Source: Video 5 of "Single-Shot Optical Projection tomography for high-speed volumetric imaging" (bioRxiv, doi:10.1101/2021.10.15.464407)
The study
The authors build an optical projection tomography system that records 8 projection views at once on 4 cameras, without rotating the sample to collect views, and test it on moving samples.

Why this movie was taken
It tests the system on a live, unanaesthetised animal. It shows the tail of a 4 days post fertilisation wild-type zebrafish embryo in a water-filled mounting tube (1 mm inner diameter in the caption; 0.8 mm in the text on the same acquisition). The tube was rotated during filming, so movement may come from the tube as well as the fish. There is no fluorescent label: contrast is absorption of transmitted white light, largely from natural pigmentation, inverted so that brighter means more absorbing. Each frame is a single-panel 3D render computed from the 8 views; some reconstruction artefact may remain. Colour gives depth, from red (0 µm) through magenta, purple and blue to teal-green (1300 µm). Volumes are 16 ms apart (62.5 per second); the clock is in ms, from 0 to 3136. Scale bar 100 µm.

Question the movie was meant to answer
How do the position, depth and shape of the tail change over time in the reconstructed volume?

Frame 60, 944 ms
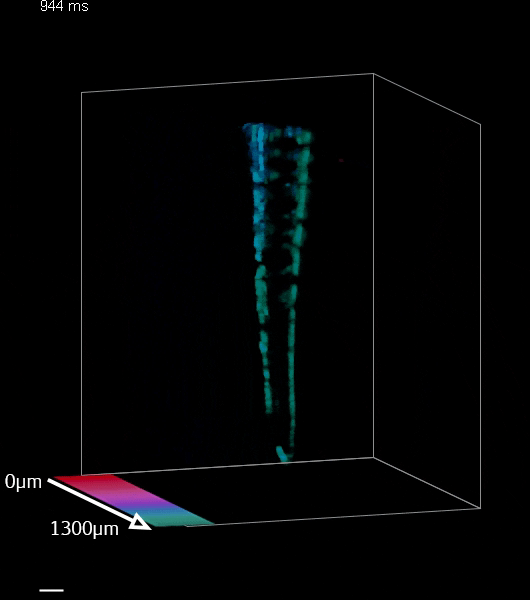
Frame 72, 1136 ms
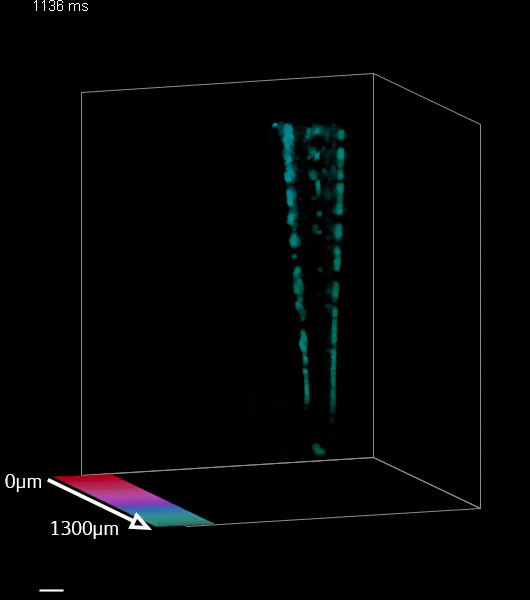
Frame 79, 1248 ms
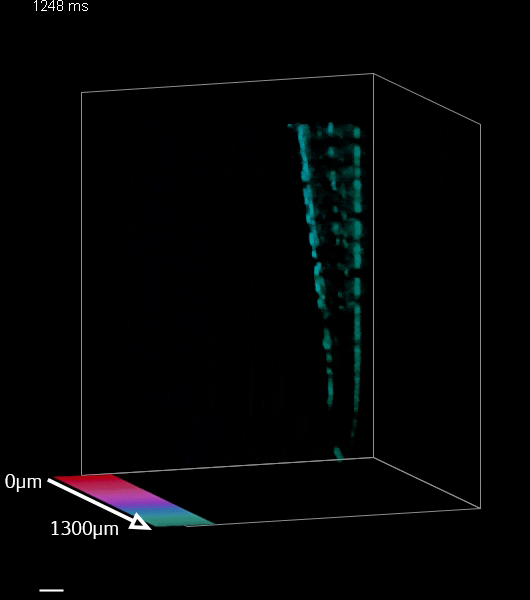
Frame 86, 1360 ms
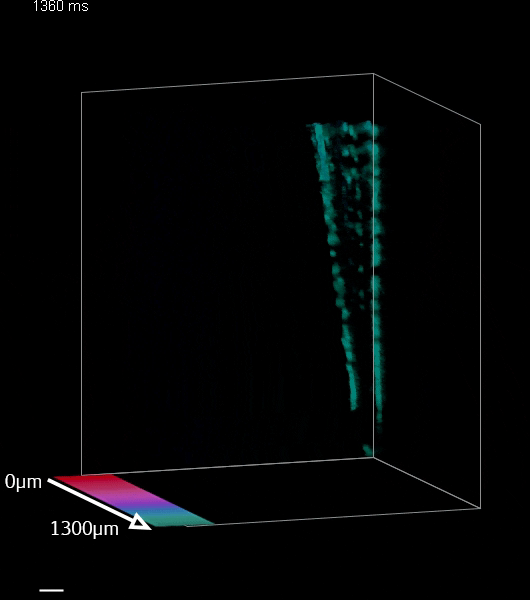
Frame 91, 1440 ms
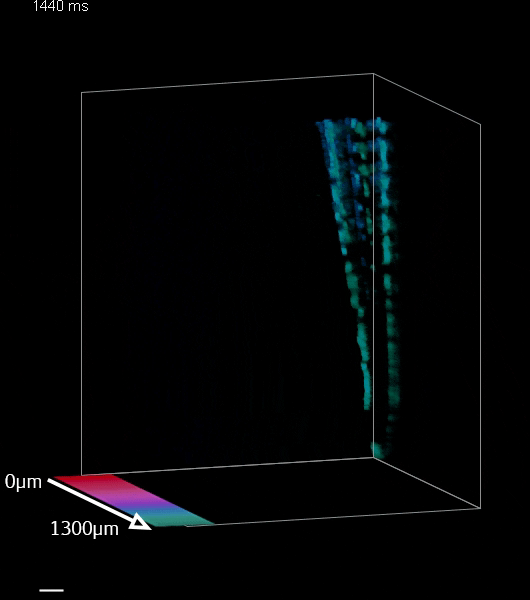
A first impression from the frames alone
The fish beats its tail for about 2.2 s but does not move along the tube. Seen: the same pigment landmarks stay at the anterior edge and the tip cluster stays near the same axial level throughout the second bout. The small axial offsets go with depth changes, as an oblique render would produce. Established: a free larva beating near 20 per second normally moves forward. Inference: the head or trunk is wedged, pressed against a barrier or held by the tube, so the swim is fictive in effect although the fish is called unanaesthetised and the tube water-filled. Failed advance removes the expected flow and visual feedback, which could alter bout length, frequency and amplitude. The notes treat the bout as ordinary swimming and do not discuss this.

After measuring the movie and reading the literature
Tube-held fish beats its tail without advancing
In one movie of one four-day-old zebrafish in a snug water-filled tube, the tail beats about 18-22 times a second in two stretches over 2.2 s, yet its pigment marks stay within about 16 micrometres along the tube; what holds the fish is not seen.

What could not be tested comes first. The head and tube ends are out of view, so what holds this fish is unknown. There is one fish and one tight-tube swimming movie, with no matched free bouts and no visual control, so any effect of missing feedback is untested.

What is seen is simple. A four-day-old zebrafish, head up in a narrow water-filled tube, beats its tail and goes nowhere. The top of the pigment stripes is the edge of the imaged volume and says nothing about movement; the gaps between pigment cells do. Measured against each stripe's own edge over frames 57-192, the gaps stay within about 4 px, or 16 um, and the two stripes end with opposite signs, so there is no common advance. Injected advances of 3-12 px were recovered at about 90%. In frames 102-142, when sideways motion has stopped, the bound is tighter: SD 1.4 um and trend at most 1.3 um in 640 ms. An apparent 9 px wander of one stripe mostly vanished with the local edge. The opening bout could not be measured.

The beat runs at about 21 Hz early and 18-19 Hz later. In three of five sideways fits the wave clearly passes from body to tip; one fit had the opposite sign, so aliasing is disfavoured rather than excluded. The first reader's single 2.2 s bout is wrong: the tail nearly stops at frames 104-110, leaving stretches of about 0.75 s and 1.3 s.

Why no advance? The fish does not sink when quiet, although tracks shift upward by 8-17 um there, and it stayed put in Video 3. In a wide tube a larva moves more than about 100 um in 28 of 69 steps. Holding by the narrow tube is the simplest reading, about 65%. The eyes span perhaps 0.55-0.6 mm, less than either stated bore, so a clear end barrier remains a rival.

The authors chose the bore to keep the sample in view, and Fig 7 prints six frames with the tip at nearly one height, but neither text nor supplement remarks on it. The nearest paper, PMC5034285, describes head-fixed larvae beating in place, with longer bouts in open loop. What remains new is one agarose-free example in 3D. 'Fictive' is a misuse. 'Free to swim' here should not be read as free to advance.

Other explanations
A. Head against a transparent end plug or meniscus: about 20%. Fits fixed position while thrusting, but would not obviously stop sinking at rest. Clear space above the head in Video 3 and Fig 6 gives no sign of it; a clear barrier would be invisible in absorption.
B. Hovering, thrust balancing weight: about 4%. No sinking at frames 40-55, but that is only 0.25 s.
C. Beating with little net thrust, body not gripped: about 7%. The wave mostly runs head to tail, which normally gives thrust; no force data, and one fit had the opposite sign.
D. Display recentred or tube moved to compensate: about 2%. The tail moves about 150 px sideways in a fixed box after frame 57.
E. Passive shaking by the turned tube: about 2%. Beating goes on at 18-19 Hz in frames 110-142 when sideways motion is stopped.

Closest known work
Nearest, PMC5034285 (opened by passages): head-fixed, tail-free larvae beat in place at 20-30 Hz; bouts 517 ms closed loop vs 770 ms open loop, first bouts 536 vs 1296 ms. Same: rhythmic beating with no advance. Differs: agarose, controlled visual flow, 2D. Left as new: only that one undrugged larva in a snug tube, without agarose, does the same in 3D.
PMC8602262 (opened by passages): less visual feedback gives longer bouts; bouts over 500 ms are rare. Differs: virtual reality, head restraint.
PMC3650304 (opened by passages): partly restrained larvae swim longer (287 ms) with spectra like free fish. Differs: agarose, prey stimuli.
Search abstracts only: PMC12889612 (futile swimming leads to passivity); PMC4910293 and PMC7590171 (larvae in microfluidic channels).

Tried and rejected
Raw tip bottom edge as axial marker: clipped by the colour-bar mask before about frame 30, and moved by bending and depth. Single-template tracking of the whole movie: locks to wrong bands during roll. One shared top edge for both stripes: gives a false wander of about 9 px on the right stripe, replaced by local edges. My earlier bound of about 5 um for the whole span: too tight, now about 16 um. Tracking of frames 1-38: stripes disagree in sign, not used. Phase correlation on Video 4: unclear content, not used. Single 2.2 s bout: rejected.

